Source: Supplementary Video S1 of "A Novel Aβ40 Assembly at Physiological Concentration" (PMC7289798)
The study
The authors add fluorescently labelled amyloid-β (Aβ40) peptide to model lipid membranes on glass and image the surface over time, to test how membrane lipid composition affects where and how the peptide attaches and aggregates. It is a cell-free system; no living cells are filmed.

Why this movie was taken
It shows one of the surfaces compared, a membrane made from brain total lipid extract (BTLE), used to mimic healthy neuronal membrane. The other surfaces in the study were bare glass and membranes of the synthetic lipids POPC or DLPC. The greyscale signal is HiLyte Fluor 647 on Aβ40, imaged by TIRF, which detects fluorescence close to the glass; the lipid itself is not labelled. The peptide was probably at 100 nM (not stated for this movie). Three square panels lie side by side; they are not labelled, and are probably three areas of the same kind of surface. Images were taken every 2 h for 48 h, matching the 25 frames. Scale bar 20 µm.

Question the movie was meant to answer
How does labelled Aβ attach to and distribute over a BTLE membrane during 48 h, and does its arrangement change with time?

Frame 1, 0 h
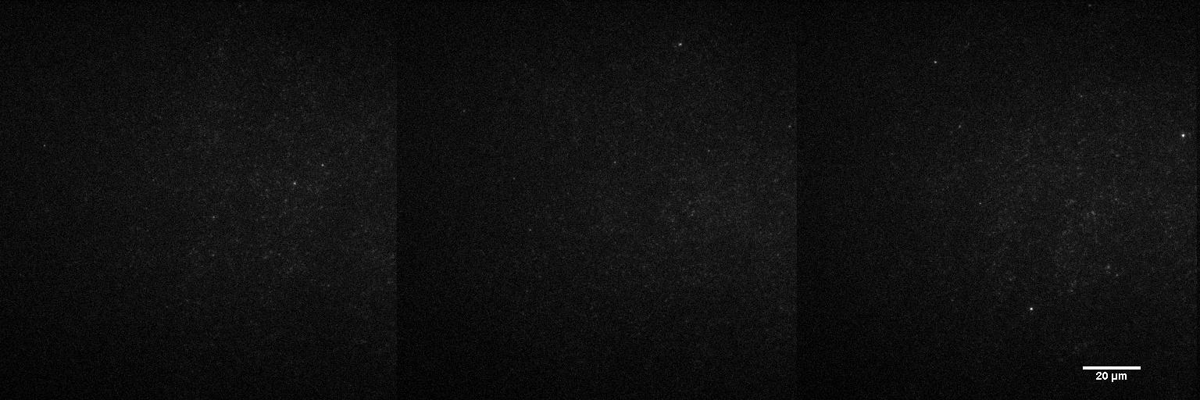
Amyloid-β40, a short amphipathic peptide cut from the neuronal amyloid precursor protein, has just met a supported membrane of brain lipids. Brain total lipid extract mixes zwitterionic and anionic phospholipids with other brain lipids, so it offers the peptide a more varied surface than a single synthetic lipid. In other work, Aβ monomers are largely disordered in solution. Membranes can hold them through electrostatic contacts, glycolipid headgroups or insertion of the hydrophobic C-terminal part, and crowding at the surface can then seed oligomers and fibrils. Fluid lipid may instead keep bound peptide mobile and dispersed, or bind little of it. The experiment asks which of these happens over 48 h.

At 0 h the surface holds little Aβ. TIRF reports HiLyte 647 only close to the glass, and all three areas are nearly dark, with a faint haze and a few separate diffraction-limited spots. The spots are probably small oligomers, or a few peptides adsorbed together, perhaps at membrane defects; their brightness alone cannot give their size. The haze could be thinly bound monomer, free peptide near the surface or camera background, and its similar gradient in each area probably reflects uneven illumination. No fibrils or large clusters are visible, and because the lipid is unlabelled, membrane continuity cannot be checked.

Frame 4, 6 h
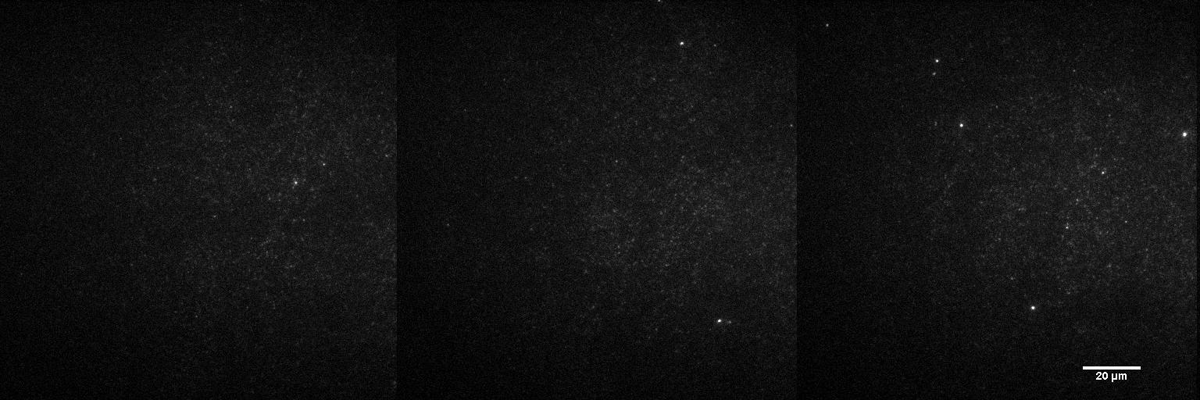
Aβ is accumulating only slowly at the brain-lipid membrane, mostly as a thin, dispersed population. After a small dip at 2 h, the HiLyte 647 signal is only slightly above its starting level by 6 h, mainly in the best-lit zone of each area, but it has become more finely granular, so the haze cannot be camera background alone. At least part of it is probably peptide adsorbing to or inserting into the bilayer. The grain pattern already recurs weakly from one 2 h image to the next, so some of this peptide may stay where it binds; at this signal level noise hides how much exchanges or moves.

A few sites are clearly fixed. Some spots present at the start stay in place and brighten, and a few others, including a close pair, appear from 2 h onward and then persist. These are probably small aggregates pinned at membrane defects or exposed glass, gaining peptide locally, although preformed oligomers landing there would look similar. One faint streak in the third area is too weak to call a fibril. So far, there is no visible large-scale assembly.

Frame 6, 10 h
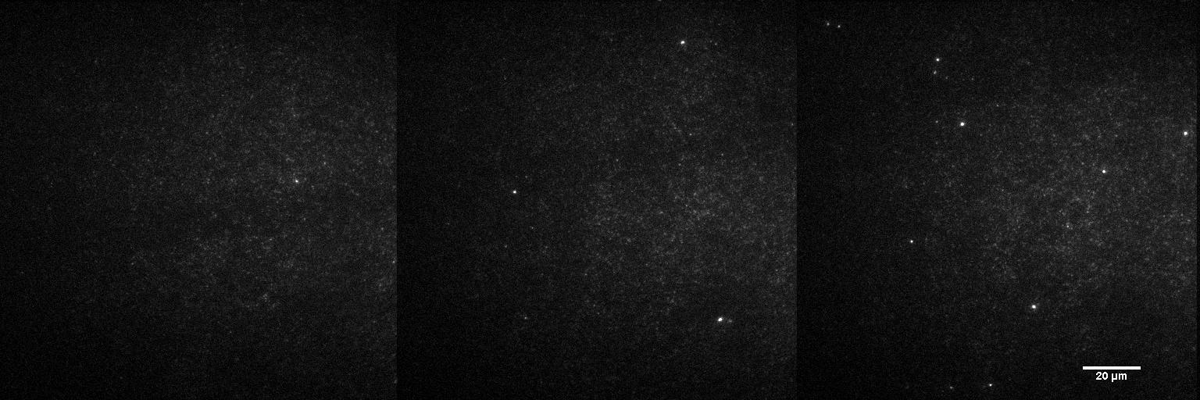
Aβ keeps loading slowly onto the brain-lipid membrane as a finely dispersed film. The HiLyte 647 signal rises a little further in all three areas between 6 and 10 h, with no abrupt step. Allowing for slow sample drift, part of the grain pattern now recurs from one image to the next. Some of the film is therefore peptide that stays where it attached, as monomers or small oligomers too small to resolve. The rest may exchange or diffuse, but noise alone could also break up so weak a pattern.

The pinned population grows both in number and in brightness. In the third area, several spots are first clear at 8 h and remain at 10 h, and another appears beside an older spot by 10 h; the second area gains a bright one by 10 h. Some older spots also strengthen in place, including a bright one in the second area and one of the 8 h spots in the third, while others hold steady. This fits scattered capture or nucleation followed by local addition of peptide at some sites, with no elongation. The faint streak in the third area at 6 h has not persisted, so it gives no support for a fibril.

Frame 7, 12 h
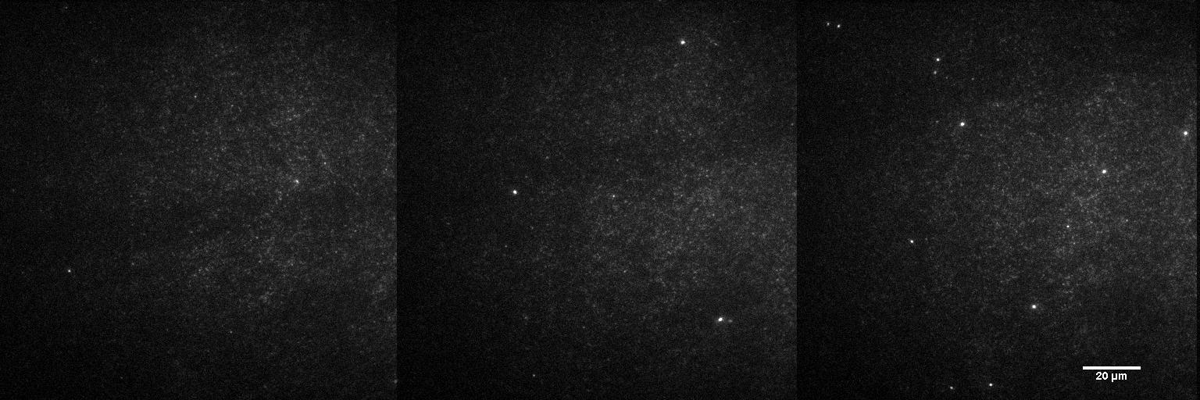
Amyloid-β uptake by the brain-lipid membrane is starting to speed up. Between 10 and 12 h the dispersed HiLyte 647 signal rises by about a quarter in all three areas, the largest step so far. The grain pattern recurs at 12 h more clearly than before, so part of the added peptide is held in place, as monomers or small oligomers below the resolution limit. Brighter illumination is unlikely, because several faint, unsaturated spots do not brighten with the film. The cause is not visible: bound peptide may be helping to retain more, the bilayer may be exposing new sites, or more binding-competent oligomers may be reaching it from solution.

Changes at isolated sites continue. In the third area, a small site that was faint at 10 h is now a distinct spot in the same position. That suggests local gain of peptide at a fixed point, such as a small aggregate adding monomer or capturing an oligomer, perhaps at a bilayer defect. A new spot has also appeared in the first area, which had few. Established spots remain compact, with no elongation, so there is still no sign of resolvable fibril growth.

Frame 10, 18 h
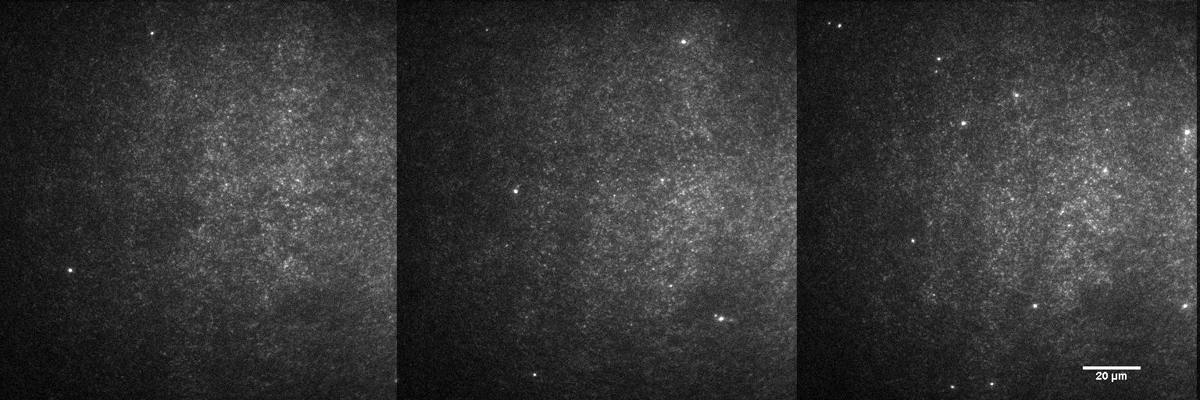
Amyloid-β is now loading onto the brain-lipid membrane much faster than in the first 10 h. The dispersed HiLyte 647 signal rises in every image from 12 h and has about doubled by 18 h in all three areas. Faint established spots that are not display-saturated hold nearly steady over the same period, so stronger illumination is an unlikely explanation. The acceleration could reflect cooperative binding, in which bound peptide helps retain more, or bilayer changes that expose new sites; the frames cannot separate these.

The grain pattern is increasingly stable as it brightens. Across all three areas a large part of it recurs at 18 h where it stood at 16 h, while unrelated areas share almost none of it, so much of the new peptide probably stays where it lands as monomers or small oligomers. The broad dim and bright zones say little about binding, because they match between areas and come from uneven illumination. Compact sites still appear: one in the first area emerges at 16 h and strengthens, two in the second are clear by 16 h and two in the third by 18 h. The dispersed layer gains most of the signal, without resolvable fibrils.

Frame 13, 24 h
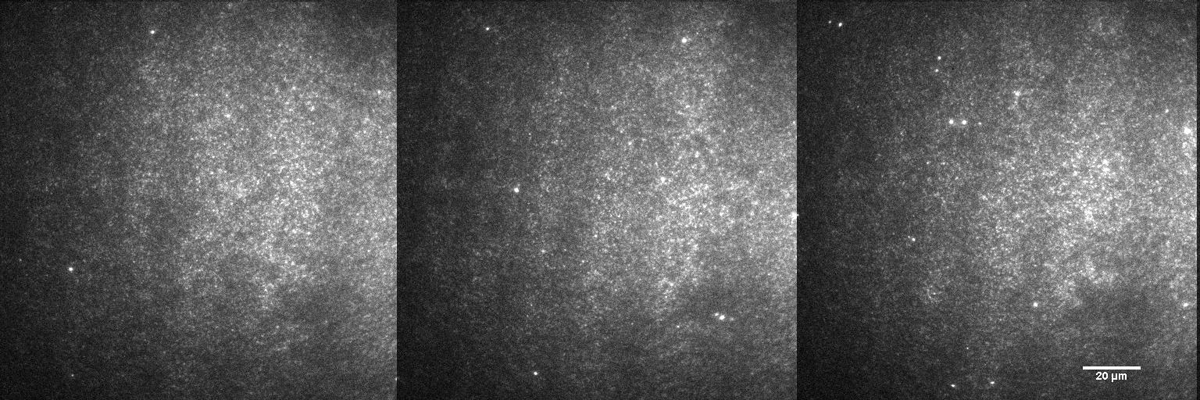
Aβ is still accumulating across the brain-lipid membrane, at a nearly steady rate and with no plateau by 24 h. The dispersed HiLyte 647 signal climbs at every 2 h image in all three areas and is about 60% higher than at 18 h, while faint unsaturated spots stay level, so growing peptide coverage remains a better explanation than brighter illumination. Once slow sample drift is allowed for, much of the grain pattern holds its place from one image to the next (correlation about 0.55, against less than 0.05 between areas). The added peptide therefore probably sits as many small, largely immobile monomers or oligomers, with gradual turnover; the pattern does drift apart over longer intervals. A layer in which most peptide diffuses freely would not keep this pattern.

Compact sites also keep appearing. In the third area, a site faint at 18 h, about 4 µm from an older one, nearly matches it by 22 h and persists; that gap argues against direct outgrowth and favours separate capture or nucleation. In the first area a bright compact spot appears at 20 h and begins to widen by 24 h, perhaps by gathering peptide around it. The second area gains two sites at 20 h. No fibrils are resolvable.

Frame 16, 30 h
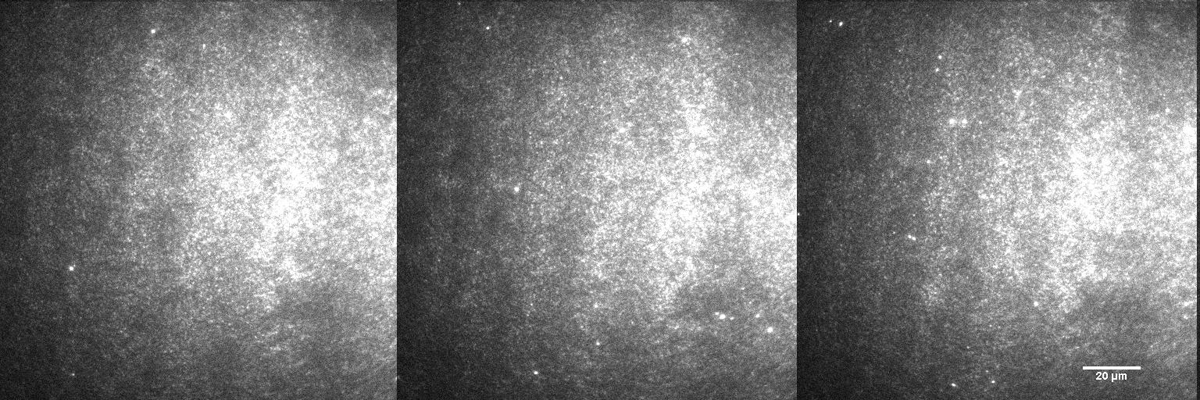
Amyloid-β is still loading onto the brain-lipid membrane at an almost constant rate, with no sign that its binding sites are filling. The dispersed HiLyte 647 signal rises about 40% from 24 to 30 h in all three areas, while unsaturated compact spots hold steady or dim slightly, so the gain is again peptide and not illumination. The grain pattern stays largely in place between images, so the layer probably thickens by adding small, mostly fixed particles. Sustained uptake suggests that the bilayer has spare capacity, or that bound peptide helps recruit more. By 30 h the brightest zones are close to display saturation, which could hide small assemblies and makes older bright spots lose contrast without necessarily losing peptide.

The compact population keeps growing. In the second area one site, absent at 24 h, is bright at 26 h and then changes little, which favours capture of a preformed aggregate; a smaller one strengthens stepwise from 24 to 28 h and then levels off, as local addition would. The compact site that appeared in the first area at 20 h broadens into a diffuse patch a few micrometres wide. A spot in the third area gains a neighbour about 2 µm away by 26 h, but no fibril is resolvable.

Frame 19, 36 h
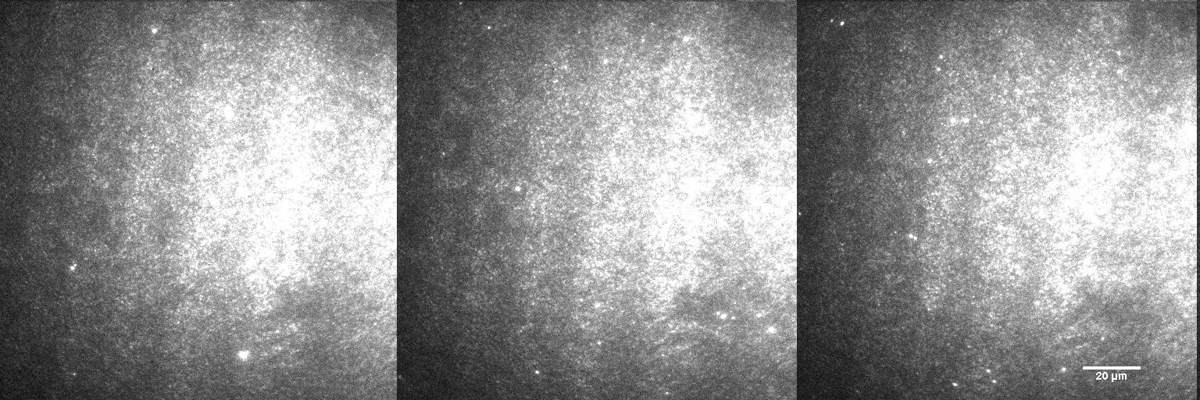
Net amyloid-β loading onto the brain-lipid membrane is slowing to a halt. The dispersed HiLyte 647 signal climbs as fast as before until 32 h, then the gain halves by 34 h and almost vanishes by 36 h. The same levelling occurs in dimmer, unsaturated film in all three areas, so it is not just the display limit. Binding and release may now be nearly balanced, because free peptide is running down or good sites are filling, although bleaching could offset some continued uptake. The grain pattern still holds its place from image to image.

A different event occurs in the first area. A large, bright deposit, absent at 30 h, is present at 32 h, spreads from roughly 8 to 11 µm² by 36 h and stays in place. Neighbouring film shows no matching depletion, so a preformed aggregate or peptide-loaded lipid particle probably landed from solution, although rapid local assembly within 2 h remains possible. It sends out no visible fibrils. In the third area two small sites gain peptide, one abruptly at 32 h and one gradually from 30 to 34 h. The short streaks near the deposit were present before it and change shape, so they are weak evidence for fibrils.

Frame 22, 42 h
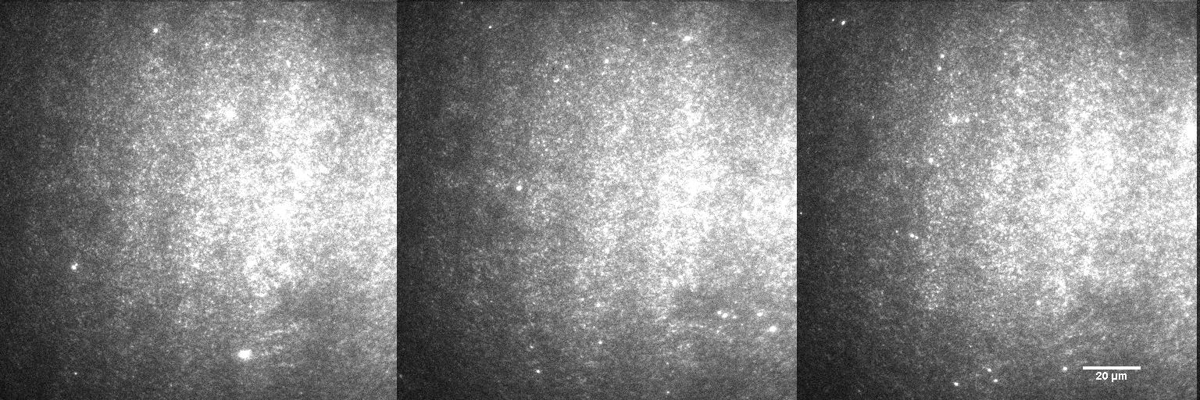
Net loading of amyloid-β onto the brain-lipid membrane has stopped and now slowly reverses. The dispersed HiLyte 647 signal is nearly level from 36 to 38 h, then falls from 40 h, and unsaturated film is about 6% below its peak by 42 h in all three areas. The grain pattern changes little between images (correlation about 0.7) and its contrast is almost unchanged, so most fixed particles remain and the loss is probably greater in the smooth part of the signal, which could include loosely bound or free peptide. Release may exceed binding as free peptide runs down. Bleaching, self-quenching or slightly weaker illumination could also contribute: faint unsaturated spots respond unevenly, some holding or gaining and others dimming.

Fixed material is retained and still added. The large deposit in the first area enlarges from about 11 to 14 µm² while the film around it dims, without visible fibrils. The diffuse patch that grew there around an earlier compact site holds its position and widens slightly, so it may be gathering peptide locally. In the second area a new small site appears at 40 h and strengthens by 42 h. No visible network has replaced the film.

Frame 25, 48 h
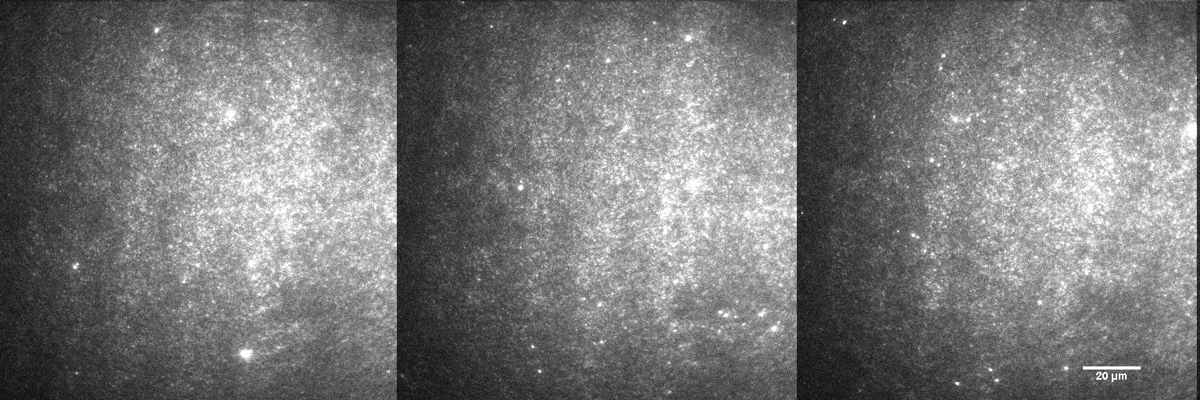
The brain-lipid membrane is still losing dispersed amyloid-β signal, while most fixed peptide stays behind. The HiLyte 647 film falls steadily, by 3–4% in each 2 h image, to about 85% of its peak in unsaturated zones of all three areas, and remains several-fold brighter than at 0 h. The grain pattern still holds its place between images, and its contrast drops by only about 5% from the peak. Net release of loosely held peptide would leave such a pattern, but bleaching, self-quenching or falling free peptide cannot be excluded, because some faint unsaturated spots dim as much as the film while others persist or gain.

As the film thins, retained material becomes visible. In the first area the diffuse patch stands out more and is wider than at 42 h, and at the edge of the third area one of the oldest spots now lies within a bright patch several micrometres across, so peptide has probably collected around some fixed sites. A diffuse brightening in the second area is much weaker evidence, because it lies in the best-lit zone. The large deposit in the first area neither spreads further nor extends fibrils. Over 48 h, peptide mainly loaded as a layer of fine, largely immobile particles and then partly declined, leaving that layer with scattered compact assemblies and no resolvable fibril network.

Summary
Brain lipid extract offers amyloid-β40 a mixed, partly anionic bilayer, where peptide can be held by headgroup contacts or by insertion of its hydrophobic part. In other work, anionic lipid in such bilayers can bind Aβ and raise its local concentration enough to promote aggregation (PMC4726094). Here the peptide mainly formed a fine, dispersed layer. At 0 h the surface held a faint haze and a few spots. Dispersed HiLyte 647 signal rose slowly to 10 h, sped up from about 12 h, then climbed almost linearly from about 16 to 32 h. It levelled off at 34–38 h and fell steadily from 40 to 48 h, to about 85% of its peak. Once the layer was bright enough to judge, much of its grain pattern held position between images and turned over gradually, so it is probably made largely of immobile monomers and small oligomers.

A second population of compact sites appeared one at a time from 2 h. These were probably small aggregates; some appeared abruptly, some strengthened in place and a few dimmed. A site that appeared in the first area at 20 h broadened into a diffuse patch. One large deposit appeared at 32 h, enlarged to about 40 h and stayed. No fibrils were resolvable.

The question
On the brain-lipid membrane, Aβ attaches mainly as a fine, dispersed and largely fixed layer, with scattered compact assemblies. The layer loads for about 34 h (0, 10, 24 and 36 h frames) and then partly declines (48 h). The arrangement changes in amount and in number of fixed sites, but no visible fibril network forms. In the study's companion movie of a DLPC membrane, by contrast, peptide lines up in micrometre-scale loops by 2 h; none are seen here at any time.

The movie answers the question well for overall course, which agrees in all three areas. Display saturation around 30–42 h hides structure in the brightest zones, though dimmer film shows the same time course. Uneven illumination limits claims about spatial distribution, and fibrils below the diffraction limit would be missed. One movie per surface cannot show which lipid property causes the difference.

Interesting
1. Dispersed signal declines after about 38 h while the grain pattern and many spots persist. Release may exceed binding as free peptide runs down, or lipid may detach with its peptide. The dimming is clear; its cause is not, and bleaching is possible. Test by adding fresh peptide at 36 h, labelling the lipid, measuring free peptide and varying exposure.

2. Uptake accelerates from about 12 h and then runs at a nearly constant rate for some 16 h. This could mean cooperative binding, a bilayer change that exposes new sites, or a supply of newly formed oligomers. I am fairly sure of the acceleration, since faint unsaturated spots did not brighten with the film, but unsure of the mechanism. Test with a concentration series, lipid-dye FRAP and single-molecule counting.

3. The fine layer keeps much of its pattern for hours, although a supported bilayer might be expected to let bound peptide diffuse. Peptide may be anchored by small oligomers, bilayer defects, lipid domains or contact with the glass. The persistence is fairly certain; the anchoring is a guess. Test with single-particle tracking, FRAP of peptide and lipid together, correlated AFM and domain dyes.

